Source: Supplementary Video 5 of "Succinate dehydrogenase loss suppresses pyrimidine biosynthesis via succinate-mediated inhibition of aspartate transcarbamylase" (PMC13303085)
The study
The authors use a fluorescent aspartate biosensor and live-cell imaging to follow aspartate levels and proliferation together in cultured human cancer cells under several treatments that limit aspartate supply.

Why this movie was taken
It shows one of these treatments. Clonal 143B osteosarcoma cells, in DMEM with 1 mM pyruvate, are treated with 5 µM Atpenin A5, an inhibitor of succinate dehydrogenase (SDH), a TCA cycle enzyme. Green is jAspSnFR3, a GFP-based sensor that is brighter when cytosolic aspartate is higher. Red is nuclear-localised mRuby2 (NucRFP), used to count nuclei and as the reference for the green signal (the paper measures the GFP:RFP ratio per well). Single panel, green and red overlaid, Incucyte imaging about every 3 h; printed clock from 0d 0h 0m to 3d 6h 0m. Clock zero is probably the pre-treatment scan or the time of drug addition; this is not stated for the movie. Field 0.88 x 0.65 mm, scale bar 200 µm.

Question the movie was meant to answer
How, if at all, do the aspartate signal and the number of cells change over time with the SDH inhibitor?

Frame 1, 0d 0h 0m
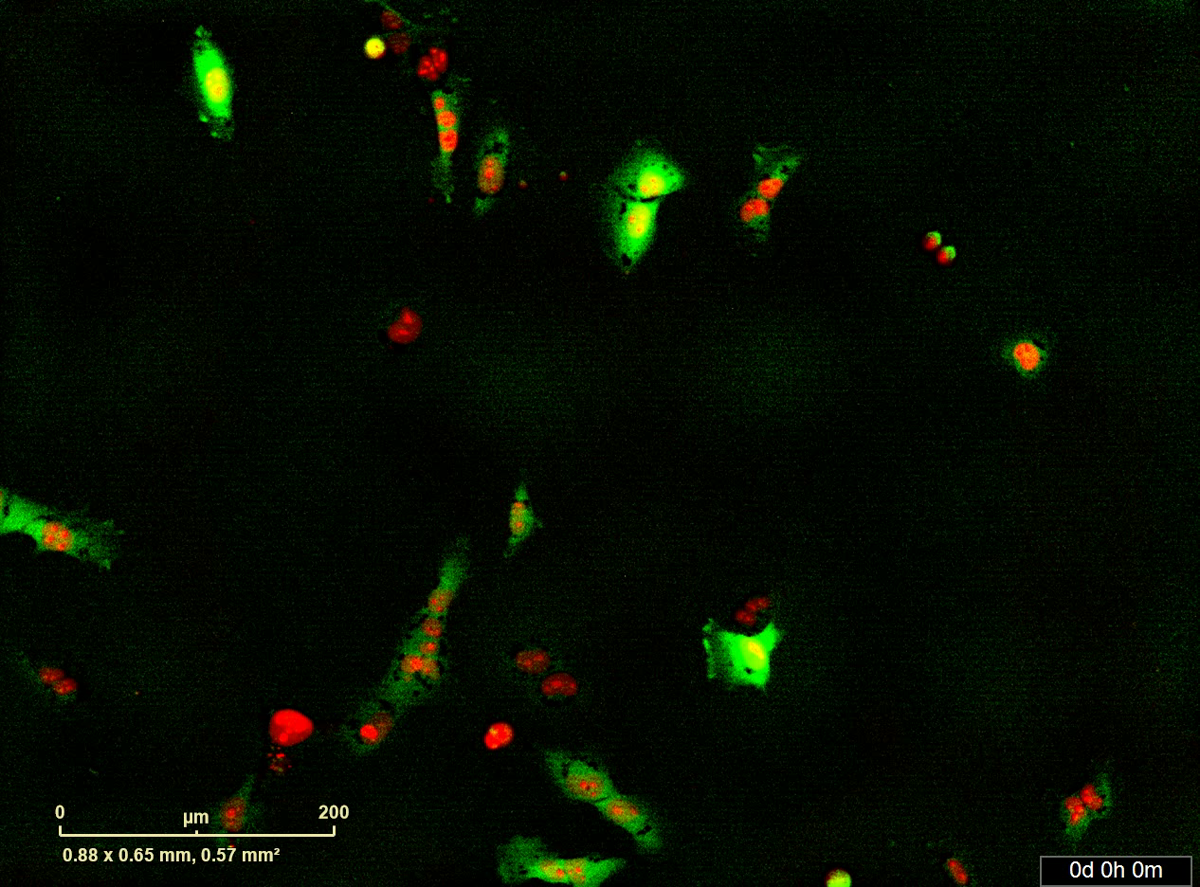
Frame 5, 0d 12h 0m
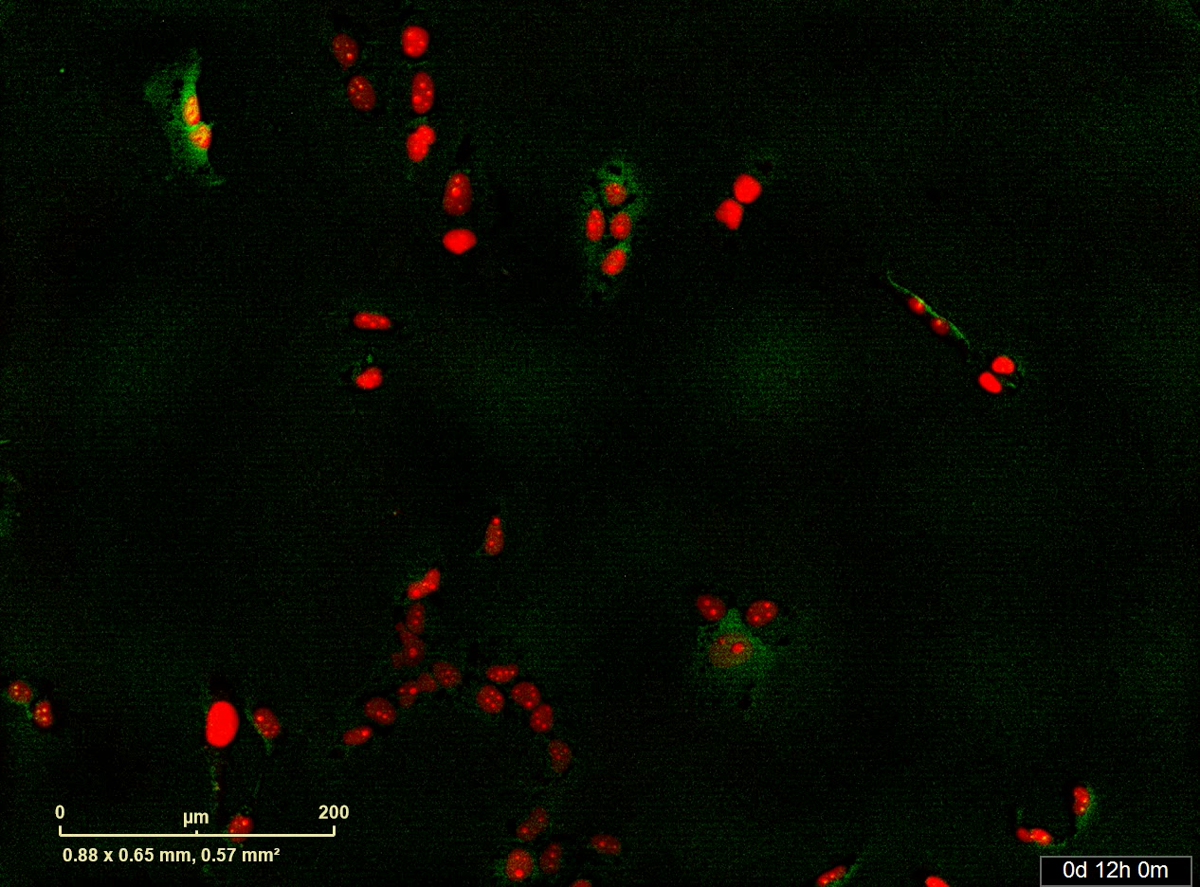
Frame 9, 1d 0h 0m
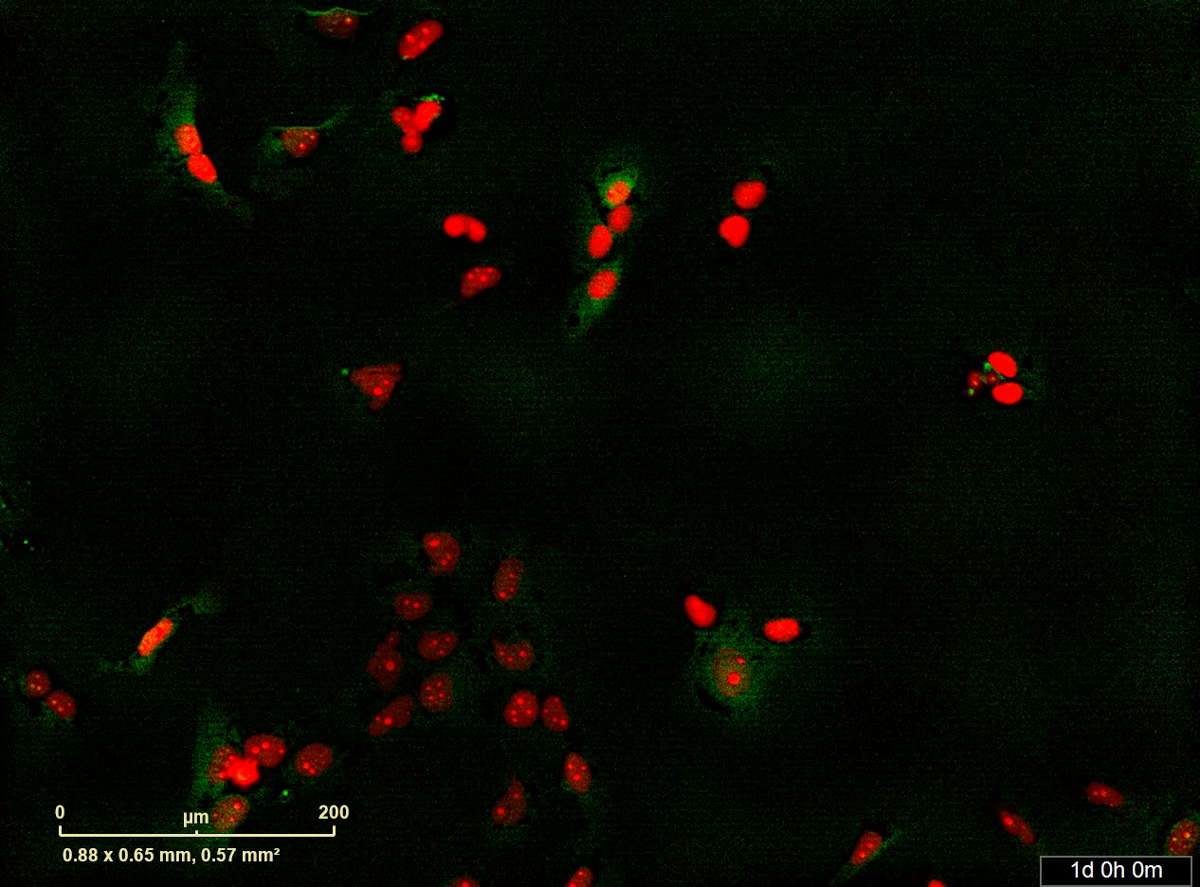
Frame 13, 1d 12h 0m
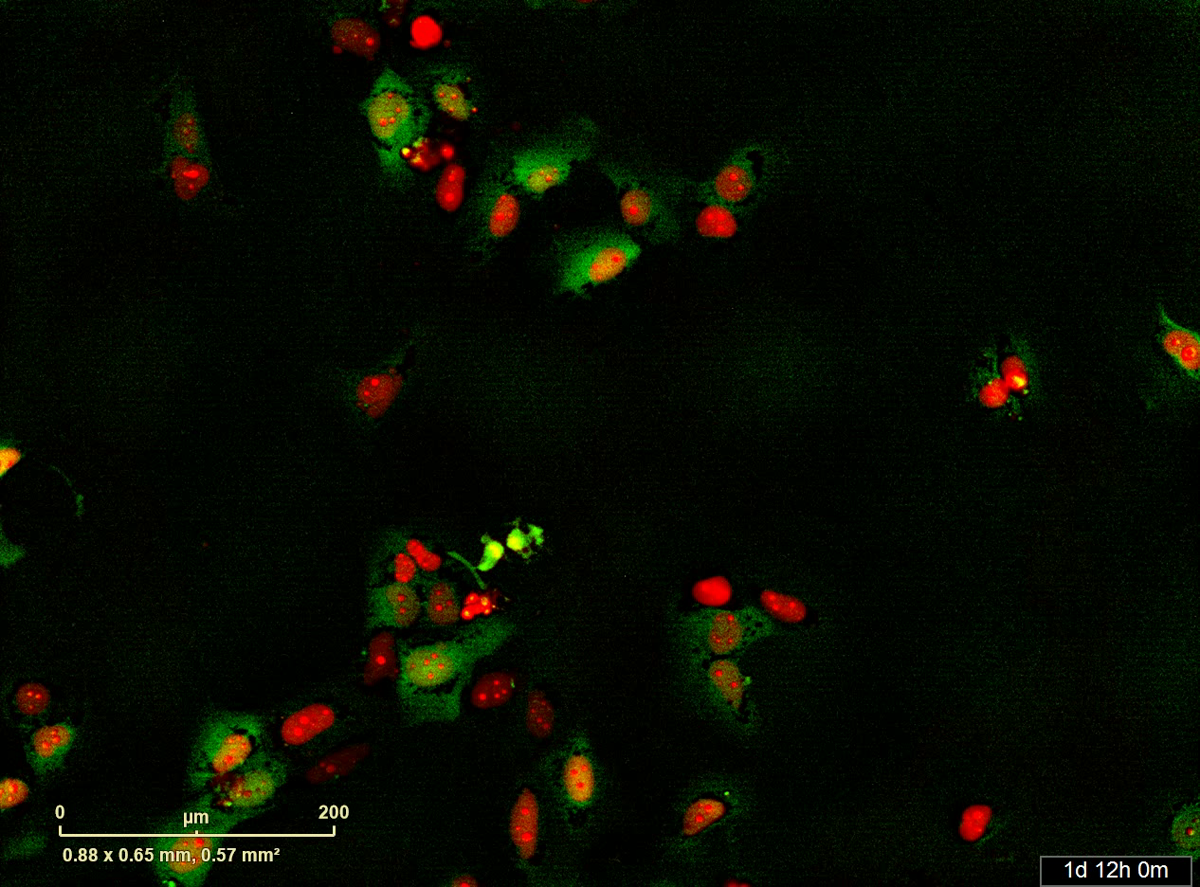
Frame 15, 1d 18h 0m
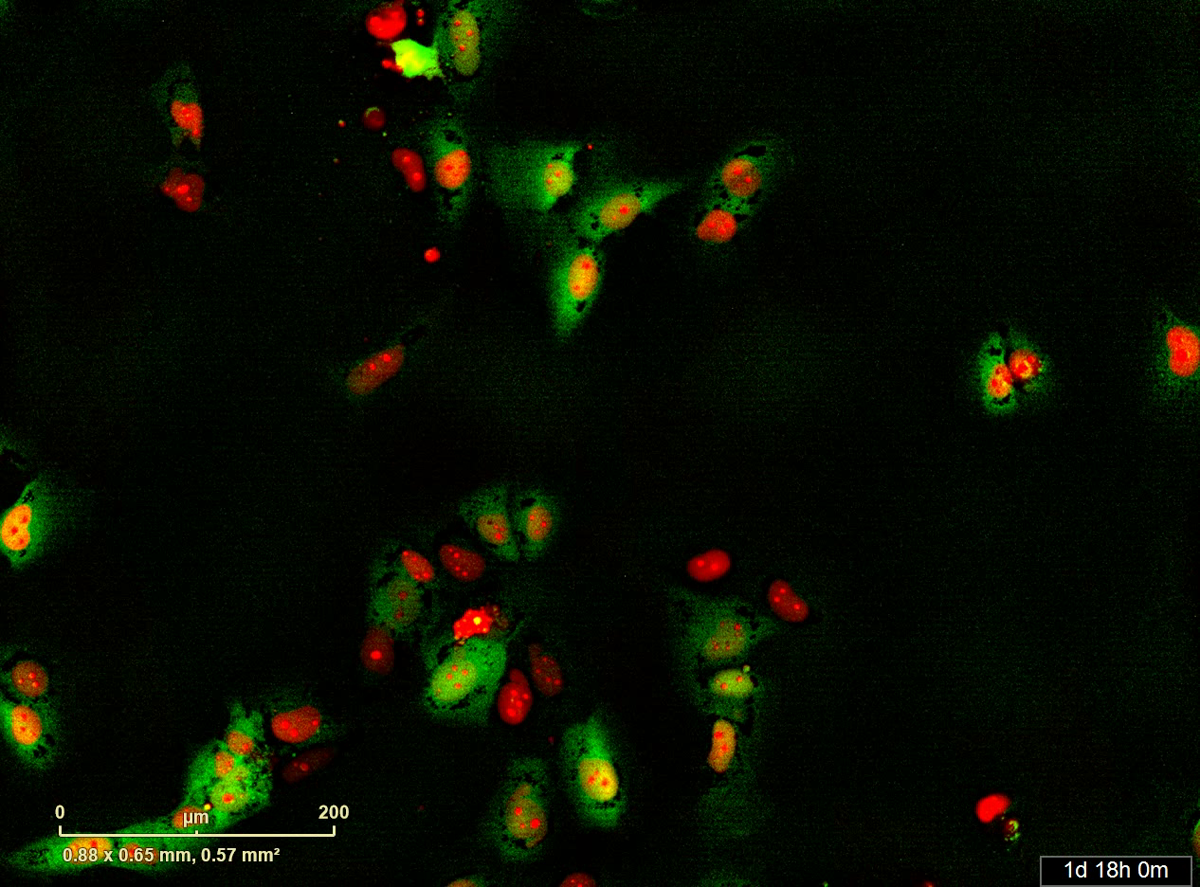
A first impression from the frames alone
An initially very bright lineage loses aspartate signal last, fails to recover while neighbours do, and still divides. Frames: this cell is among the brightest at clock zero and divides by about 6 h. Its daughters keep the strongest residual sensor through about 1d, then fade from 1d 3h, just as other cells brighten. They are almost sensor-free by 1d 21h, yet the lobed lower cell splits by 2d 6h. The notes attribute dim dividers to low sensor expression, but this lineage began bright and did not divide between about 6 h and 2d, so simple dilution is a poor explanation. Inference: either these cells truly lack the late bypass and divide with little aspartate, or they lose or silence the sensor. The first would show divergent metabolic states within a clone.

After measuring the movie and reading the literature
Two sister cells recover their aspartate signal differently
After a drug blocks the enzyme SDH, one bright cell (a single case) divides into two daughters: one regains part of its aspartate-sensor glow while the other goes dark and still divides, and the movie cannot show whether the dark cell lacks aspartate or lacks the sensor.

This concerns one lineage and, within it, one of two daughters. The tests that would explain it (adding aspartate at the end, staining for sensor protein, a ratiometric control) cannot be run on the movie, so only intensities and a division are shown; the cause is untested.

The isolated cell at upper left can be followed by eye through all 27 distinct frames. It begins saturated in the sensor channel and divides at about 6 h. Its daughters have equal nuclear green at 12 h (119 and 120), although the ring around the nucleus already differs (46 and 25). They lead the field for about 15-18 h; by 24 h other cells exceed them.

What the first reader called a failing lineage is two sisters that part. The upper one fades to about 30 and partly recovers (63 at 2d 6h, 56 at the end, close to the median nucleus). The lower one falls to 11 by 1d 3h and to background by 1d 21h. Its nucleus enlarges and becomes lobed, and between 2d 0h and 2d 6h it is replaced by two compact nuclei with nearly the same total red. A nearly dark cell therefore divided. Its loss is not dilution: green fell about tenfold with no division while red rose. The two other bright-starting lineages followed, by eye, brighten again, so a non-recovering branch is in one of three.

A single-wavelength sensor reads the same when aspartate is low and when sensor is scarce. Dim nuclei are in both vehicle movies and at time zero here, the two fluorescent proteins come from separate constructs, and red varies fourfold in the upper daughter. I favour variation in sensor amount on top of the shared fall and rebound (about 48%) over a real aspartate difference (about 33%) or a damaged cell (about 12%).

Several results speak against my choice. Other cells go nearly dark and then turn green, so darkness is not proof of lost sensor. The lower cell shows faint green at 2d 3h and one descendant does at the end. The one vehicle colony viewed dims but never goes dark, and that medium has a reported aspartate decline.

The paper reports the fall and rebound per well, with no lineage data in the passages read; its figures were not available. Heritable metabolic differences within a cancer line are known for glucose. What remains new is one sister split, useful mainly as a caution that single-cell brightness in this clone is not a direct measure of aspartate.

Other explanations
1. Truly different aspartate state: L stays aspartate-poor and divides once. About 0.33. For: sisters with equal nuclear signal at f5 diverge without division; other cells go near-dark and come back, so darkness can report aspartate; wells under rotenone keep growing at about 0.25 doublings per day. Against: one daughter of one lineage; no independent readout; dim cells also in vehicle. Untested.

2. Sick or abnormal cell: L's nucleus grows from about 500 to about 1500 px and becomes lobed before division. About 0.12. For: nuclear shape; the paper reports replication stress. Against: it makes two compact nuclei that are still followed at f27. Untested.

3. Tracking error: about 0.02 for L up to f17; about 0.10 for the f19 pair and later, when scans are 3 h apart and cells cross. The f17 red neighbour is matched to a cell at f18 by position and an attached green fragment only.

4. Dilution by division: rejected for L.

5. Display, cell thickness or clipping as main cause: about 0.03. They distort values and saturate the brightest cells, but the sister difference is in nucleus and ring alike.

Rival 3 is about identity, so it is not exclusive of the causes.

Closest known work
Nearest that I opened: PMC13303085 (source): same movie, population fall and rebound, values per well. Left as new: a split between two sisters, n = 1 lineage.
PMC10942590 (sensor paper; keyword passages): same sensor; clones made 'to yield cell lines with uniform expression' and GFP normalised to RFP for expression differences; no per-lineage result in those passages.
PMC7900713 (keyword passages): single-cell glucose FRET sensor; metabolic state varies within a line and daughters resemble parents; other metabolite, ratiometric, and similarity where this case shows a split.
PMC13228284 (keyword passages): SDHB-knockout 143B clones adapt by two routes, complex I suppression or pyruvate carboxylase; clones over months, not sisters over hours.
Abstract or its opening only: PMC10027318 and PMC4632646 (alternative aspartate synthesis and pyruvate carboxylation after SDH loss, bulk); PMC9764128 (transgene expression variable and often silenced); PMC11870577 (preprint of the source).

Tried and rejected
Whole lineage failing to recover (U partly recovers). 'Last to lose signal' after about 18 h. Immigrant origin of the dim pair (by position and attached fragment). Dilution by division. Bright red hiding green. Dim nuclei being specific to SDH inhibition (present in 2 of 2 vehicle movies). Limits: per-nucleus tables contain up to five scale-bar glyphs (G 123-186), removed only by eye when ranking; nucleus counts are segmentation counts, not curated; automatic tracking was not done; figure images not available.

